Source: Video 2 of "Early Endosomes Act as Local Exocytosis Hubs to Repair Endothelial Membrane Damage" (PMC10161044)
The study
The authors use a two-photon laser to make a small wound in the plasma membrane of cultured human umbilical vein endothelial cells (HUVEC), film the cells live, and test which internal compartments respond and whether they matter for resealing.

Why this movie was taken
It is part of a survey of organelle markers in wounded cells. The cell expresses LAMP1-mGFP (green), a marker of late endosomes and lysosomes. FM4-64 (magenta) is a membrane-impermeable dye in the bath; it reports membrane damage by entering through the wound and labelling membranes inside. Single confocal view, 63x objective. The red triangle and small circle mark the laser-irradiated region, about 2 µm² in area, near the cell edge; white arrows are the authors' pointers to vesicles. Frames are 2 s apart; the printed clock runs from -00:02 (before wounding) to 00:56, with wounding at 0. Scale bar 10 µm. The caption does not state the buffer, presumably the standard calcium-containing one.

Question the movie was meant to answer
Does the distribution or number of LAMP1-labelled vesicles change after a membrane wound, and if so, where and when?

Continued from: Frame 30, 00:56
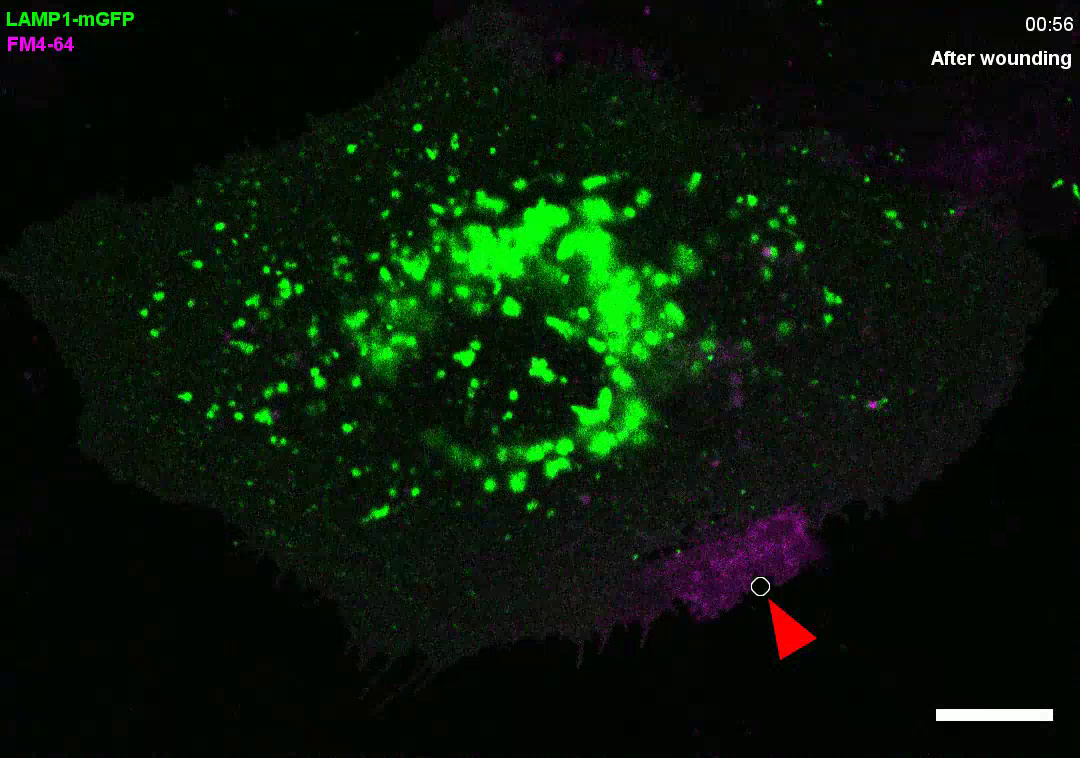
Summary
A calcium surge through a membrane wound probably makes late endosomes and lysosomes, chiefly nearby ones, fuse with the plasma membrane. Before wounding (-00:02), this cell keeps large LAMP1 vesicles around its nucleus and small ones scattered outward. FM4-64 enters at the wounded edge by 00:02. Within 15 µm of the breach, the cell loses nearly half of its LAMP1 vesicles by 00:02 and about 70% by 00:04; vesicles at the nearest lateral margin, 32-35 µm away, fade by 00:04. Some larger vesicles on the wound-facing side lose LAMP1 by 00:12. Single vesicles elsewhere gain FM4-64 as they lose LAMP1: two beyond the nucleus by 00:04, one 18 µm from the breach at 00:06, another beyond the nucleus at 00:12, and one 29 µm away at 00:38. Most perinuclear vesicles remain, and none visibly travels to the breach.

The FM4-64 patch beside the wound brightens steeply for about 10 s and levels off until about 00:28. It then brightens by roughly a fifth, while the wounded margin bulges out by a micrometre or more, and flattens again by about 00:52. Dye farther into the cell does not rise after 00:12. Entry has slowed greatly, but resealing is unproven.

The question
Yes: LAMP1 vesicles become fewer, mainly at the periphery on the wound-facing side. Loss starts within 2 s beside the wound and reaches the lateral margin by 00:04; comparing -00:02 with 00:12 shows it clearly. Frames from 00:28 to 00:56 show only scattered later losses and no obvious restocking. The distribution changes because peripheral vesicles disappear, leaving the perinuclear population, with no visible migration toward the breach.

The movie answers where and when clearly for this cell, but only partly establishes the mechanism. Fusion is the best explanation, but focus drift probably explains some slow dimming, especially beneath the nucleus. One cell, without a calcium-free control, cannot show generality or a role in resealing. Early endosomes vanish just as fast in a companion movie, and this endothelial system is reported to rely mainly on their exocytosis for resealing [PMC11672324].

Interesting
Distant vesicles exchange signals in place: those 18, 29, 31, 44 and 47 µm away gain FM4-64 while losing LAMP1, with no dye trail from the wound (00:04, 00:12, 00:44). Fusion pores open to the bath could explain this, with internal membranes holding dye where it persists; the vesicle 47 µm away loses both labels. I am moderately confident; pH-sensitive LAMP1 and preloaded dextran, filmed by TIRF where vesicles lie near the basal membrane, would test it.

Small peripheral vesicles respond while most perinuclear ones do not. I am confident of the difference, but not its cause: position, calcium exposure or fusion machinery. Calcium imaging, uniform ionophore stimulation and moving lysosomes outward through Arl8 would separate these.

The LAMP1 lost from vesicles does not reappear as a stronger haze, which stays level or falls slightly. It may be diluted over a plasma membrane of thousands of square micrometres, or held in small patches, as reported for another lysosomal membrane protein in fibroblasts [PMC439782]. I am confident that the haze does not rise, but not why. Antibody against LAMP1's luminal domain on unpermeabilised cells, plus a separate membrane marker, would test delivery to the surface.

